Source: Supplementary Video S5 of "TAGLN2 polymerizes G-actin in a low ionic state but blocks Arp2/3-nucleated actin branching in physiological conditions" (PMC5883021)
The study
The authors use purified proteins and cultured cells to ask how TAGLN2 affects actin assembly, in low-salt buffer and in buffer close to physiological salt, and whether it alters the action of the Arp2/3 complex, an actin nucleator.

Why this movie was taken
It is the comparison condition without TAGLN2, to be set beside a matching movie with TAGLN2 added. There are no cells. Non-muscle actin (0.2 µM, labelled with the green dye Atto488, shown in grey) is mixed with 2.5 nM Arp2/3 complex and 50 nM VCA, the WASp domain that activates it, in high-salt buffer, on a coverslip coated with NEM-treated myosin II, to which filaments can attach. Brightness reports labelled actin. Single panel with a circular field; fluorescence time-lapse (TIRF or confocal; the text is not clear which for this movie). The printed clock runs from 0 to about 23 min over 140 frames, about 10 s apart. Scale bar 2 µm.

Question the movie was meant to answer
What actin structures, if any, form over time when Arp2/3 and VCA are present, and how are they arranged?

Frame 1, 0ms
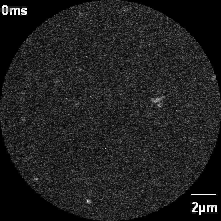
This is a purified system in which actin can start filaments unaided, but slowly. Actin monomers rarely nucleate on their own because dimers and trimers fall apart, yet in the companion movie without Arp2/3 or VCA the same actin still forms sparse, slowly growing filaments. With 0.2 µM actin, only slightly above the barbed-end critical concentration known from other work (about 0.1 µM), any filament should grow by a few tenths of a micrometre per minute or less. VCA delivers actin monomers to the Arp2/3 complex and activates it. On the side of an existing filament, the complex then starts a daughter at about 70°, with its barbed end free to elongate. Because each daughter can become a mother, branching feeds on itself after a lag. NEM-myosin holds filaments to the glass without walking along them. With TAGLN2 absent, the movie sets the baseline for how much branched actin forms and how it is arranged.

At the start, nearly all the actin is probably still monomeric and diffusing, since most of the surface carries only a grainy haze. One small assembly, just over 1 µm across, already has short arms diverging from a brighter core, so it may be an early branched cluster that formed during mixing. It could also be a captured oligomer or aggregate, as could the few faint spots elsewhere. Growth of new arms would tell these apart.

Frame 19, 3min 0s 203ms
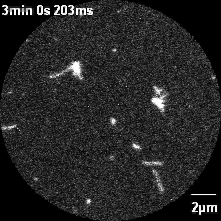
Actin is now assembling in two ways: a few sites build up into dense clusters, while nearby filaments simply elongate. The assembly present at the start brightens, fills in and sends out new short arms, which favours a branched Arp2/3 cluster over an inert aggregate. Each new daughter probably offers more side for branching, so mass accumulates locally, although individual junctions are unresolved in the bright core. A second cluster appears between 1:00 and 1:30 already over 1 µm long, so it probably landed after forming in solution; its core then thickens as one arm extends to about 2 µm.

Two sparse filaments near the scale bar reach nearly 2 µm without visible branches. One changes angle, suggesting loose tethering, and the gap between them leaves a mother–daughter link unproven. Growth of roughly 0.5–0.7 µm/min exceeds my earlier estimate, perhaps because effective monomer concentration is higher than assumed. Several compact spots do not elongate and may be aggregates.

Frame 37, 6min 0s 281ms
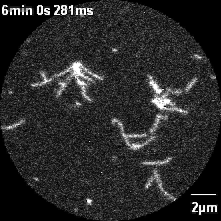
Branching now spreads from the dense clusters to individual filaments. On a curved filament in the middle, a side filament is a nub when the mother comes into view and grows to nearly 2 µm, leaving at roughly 60°. Another branch forms on the formerly bare filament near the scale bar. On the longest arm of the fan-shaped second cluster, a nub rises late in the interval from a stretch that was bare before, at about 80°. These angles bracket the 70° of an Arp2/3 junction, as loosely held filaments might. Both clusters send arms outward, as expected if pointed ends sit at junctions and barbed ends grow freely.

Growing ends gain about 0.4–0.8 µm/min, yet more than 2 µm of the curved filament appears within 10 s, between 3:40 and 3:50. It therefore probably grew out of view and settled onto the myosin. Because it runs through the sites of two compact spots, those were probably its tethered portions, not aggregates as I suggested; other spots remain inert. Some apparent links between structures may likewise be chance contacts.

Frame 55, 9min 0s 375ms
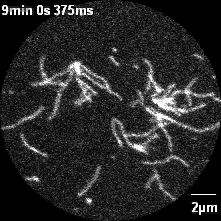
The network is expanding by barbed-end growth and fresh branching, but individual ends stop and start. The fan's lower-left arm advances by about 0.65 µm/min, while the fan's longest arm adds nothing. The branch on that arm lengthens from about 0.8 to nearly 1.9 µm and then pauses from about 7:20 to 8:50. The filament above the scale bar holds still until about 7:10, after which one end gains about 1.5 µm while the other stays put, so the moving end is probably barbed. Neighbouring ends behave differently at the same moment, so local arrest, perhaps by attachment to the myosin, is likelier than a shortage of monomer.

The other cluster becomes a tangle partly by capture. Between 6:50 and 7:00 a filament about 2.5 µm long appears beside it, too fast for elongation, and then merges with a second bright core. Two more filaments, each 1.5–2 µm long when first seen, probably landed in the open area before lengthening.

The apparent bridge to the curved filament separated by 6:30, so it was a chance contact. The curved filament's free end then extends back alongside itself, as a tethering bend or a new branch. The inner arm of the small forked filament also stays the same length, so it has probably stalled; the other arm ends at the field edge.

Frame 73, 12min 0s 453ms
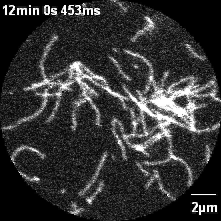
Elongation at the old rate, together with new branching, is turning separate assemblies into one crowded network. The tangle gains most: its core spreads and several roughly parallel arms fan out, giving bright bands where closely packed filaments overlap. On the curved filament's side branch, a nub appears at about 9:30 and grows toward the tangle, probably a second-generation Arp2/3 daughter. The fan's upper branch gains about 2 µm, or nearly 0.7 µm/min, so monomer still does not appear limiting, although the fan's lower-left arm pauses from about 10:00.

Not every junction is a branch. The filament at the left margin grows its free end into the fan, and the fan's long right-hand arm reaches the tangle; both links are probably crossings.

Weak tethering also shapes the network. The lower-left filament bends into a hook within 10 s, its tip coming to lie at the field edge near a neighbouring short piece, while a branched assembly probably lands near the top around 10:50–11:00 and swings.

One supposedly inert spot, below the isolated straight filament, now bears an arm about 2 µm long, so it was probably a seed or tethered fragment.

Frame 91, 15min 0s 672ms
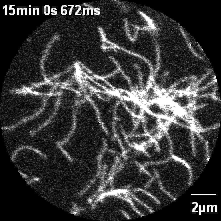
Capture of ready-made assemblies now adds actin faster than elongation alone could. Between 13:00 and 13:30 an assembly with several arms, each micrometres long, appears beside the foot of the isolated straight filament, so it probably branched in solution and then caught on the myosin. Its bright rim suggests overlapping filaments. By 14:30 a filament over 3 µm long also joins the top assembly to the tangle, while blurred strands, probably loosely held, span from the landed fan toward it.

Barbed-end growth continues: two of the fan's arms gain 1.7–1.8 µm in three minutes, or about 0.6 µm/min, so monomer depletion is still not evident. One of them resumes at about 12:30 after its pause, whereas the fan's upper branch stops at about 12:10 and stays stopped, so arrest can be brief or long. The other growing arm meets a short filament that arose separately around 13:00, making their sharp corner a contact, not an Arp2/3 branch. On the curved arm near the scale bar, a brighter stretch lengthens from a nub to nearly 2 µm, probably a second filament growing alongside.

The small forked filament's inner arm, which lies well inside the field, still has not grown, which supports a lasting stall.

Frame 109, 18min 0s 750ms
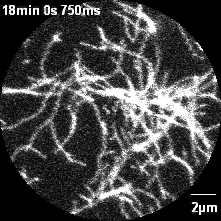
Elongation, branching and side-by-side packing are now closing the gaps between assemblies, so the actin increasingly forms one continuous mesh. At the fan's left edge, two strands stay apart near the fan but run on together beyond the point where they converge, as a single bright line that reaches the field edge by about 16:00. The strands between the landed fan and the tangle crowd into a thick band. No crosslinker was added, so this probably reflects overlap and shared tethering; true bundling cannot be told apart here.

Monomer still seems sufficient: a filament growing leftward from the top junction advances by about 0.6 µm/min. The fan's upper branch remains arrested, and a bright spot forms at its stopped tip from about 17:00. New short arms appear on the landed fan and on the fan's apex, probably Arp2/3 daughters, while the top assembly gains several arms.

The short filament that met the fan's arm extends from both ends by over 1 µm. Because pointed ends grow far more slowly, it probably contains two overlapping filaments, or one extension is a new branch or the fan's own arm growing on past the corner. Its upper end advances about 0.6 µm/min across a gap to reach another arm of the fan, making that apparent junction a contact rather than a branch.

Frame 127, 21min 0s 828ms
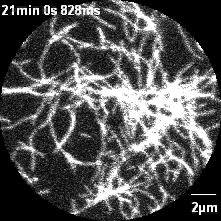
Filament ends are now growing into their neighbours, so open arms become closed loops and the actin approaches one connected mesh. The fan's lower tip gains about 1 µm and meets its long arm by about 20:00. Near the top left, an arm rising from the fan's apex and the filament growing leftward converge on a small assembly that has formed at the stopped tip of the fan's upper branch and extends its own arm to about 1.5 µm. These closures form tip-first, so they are contacts, not Arp2/3 junctions. The lower-left fork gains a downward arm that starts as a nub at about 18:10 and reaches roughly 1.6 µm. It emerges where the fan's arm had just crossed the hooked filament, so it may be that arm's tip growing on, not a daughter.

The fan tip's roughly 0.4–0.5 µm/min lies within the earlier range, so monomer depletion remains unproven.

The tangle fills its gaps, probably through branching, elongation and capture, but display saturation hides their separate contributions. On its upper edge an arm about 2 µm long appears between 19:30 and 20:00, then swings upward; it was probably captured or re-settled and stays loosely held. Inside the fan a filament starts as a spot at about 19:40 and grows to about 1 µm, so it is live, although whether it nucleated there or landed as a seed is unclear.

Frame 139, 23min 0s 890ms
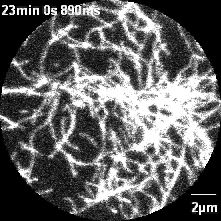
The actin ends as a connected mesh of crowded cores joined by curved arms, still gaining mass through elongation, new filaments and capture. Filaments still lengthen: the one inside the fan reaches about 1.6 µm. A nub below the fan's lower tip grows to about 1 µm, probably an Arp2/3 daughter. Both gain only about 0.3 µm/min, half the usual earlier rate, so monomer may be starting to run down. Two ends are too few to show it, and the field's total signal is rising as fast as at any time.

Rapid links probably reflect settling filaments. Within 20 s, a straight strand several micrometres long joins the tangle to the landed assembly; near the top, another closes a small loop between 21:40 and 22:00. At 22:40 two arms, each about 1 µm, appear within 10 s on either side of a new bright node on one of the fan's arms. They look like branches, but they came too fast to have grown, so a small assembly probably settled across the arm.

Without TAGLN2, this mixture supports extensive, unevenly distributed assembly. A few isolated branches look Arp2/3-like, but crossings and saturated cores prevent counting true junctions, and this movie alone cannot give TAGLN2's effect.

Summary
Purified actin assembles here by a process that can reinforce itself. VCA activates Arp2/3 on the sides of existing filaments, each daughter can become a mother, and NEM-myosin holds the products to the glass. At 0 min nearly all the actin was probably monomeric, with one small cluster present. By 3 min that cluster had grown arms, a second had appeared, and sparse filaments were elongating. By 6 min side filaments were growing from individual filaments at about 60–80°, near the 70° of an Arp2/3 junction. Growing ends typically gained about 0.6 µm/min (0.3–0.8), but several stopped for minutes while their neighbours grew, and filaments that had probably formed in solution settled among them. Around 13:00–13:30 a large multi-armed assembly appeared at once, probably also captured. By 18 min, strands between the main assemblies had crowded into thick bands. By 23 min, tip-first contacts and landings had closed many loops, leaving a connected mesh around crowded, saturated cores. Total signal was still rising at the end, so monomer depletion was not evident, although the last two ends that could be followed grew slowly.

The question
Extensive actin forms: branched clusters, individual filaments with side arms, and eventually a continuous but uneven mesh of dense cores, curved arms and closed loops. The movie answers the question clearly for overall amount and arrangement (0, 12 and 23 min), but only partly for Arp2/3 branching. The best evidence is at 5:30–6 min, when a nub rises from a bare stretch of the fan's arm and the curved filament's side filament lengthens, both at branch-like angles. Later junctions mix branches, crossings and captured filaments, and saturation hides the cores. The companion movie of actin alone in high salt gives a reference: its filaments stay sparser, without dense radiating clusters, and cover about one fifth of the field by 22:40, against about three fifths here. That does not isolate Arp2/3's share, because filaments also elongate faster here and each condition is a single field. TAGLN2's effect needs the matching movie.

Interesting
First, growing ends advance about 0.6 µm/min, several times faster than known rate constants predict for 0.2 µM actin (about 0.15 µm/min). Isolated filaments in the companion movie of actin alone gain only about 0.2–0.3 µm/min. Arp2/3 is not expected to speed free barbed ends, so the free actin, temperature or buffer may have differed. I am fairly sure of the rates, not the cause. Tip tracking in replicates across an actin concentration series would test this.

Second, single ends arrest and some restart: the fan's longest arm stops for about four minutes from 5:20, and its upper branch halts at about 12:10, while other ends grow. I am confident of the arrests; tethering, photodamage or a blocked barbed end are guesses. Varying NEM-myosin density and light dose would separate them.

Third, micrometres of filament appear within 10–30 s, so capture from solution probably supplies much of the mesh. Some arrivals look like branches, as at 22:40. I am fairly confident that capture occurs, but not of its share. Adding actin in a second colour midway would separate landing from growth. Neighbouring strands also run on as bright lines, as at the fan's left edge, though no crosslinker is listed. Shared tethering or overlap could explain this, as could methylcellulose if the buffer contained it, since it can bundle actin [PMC2443286]; I have low confidence that it is true bundling.

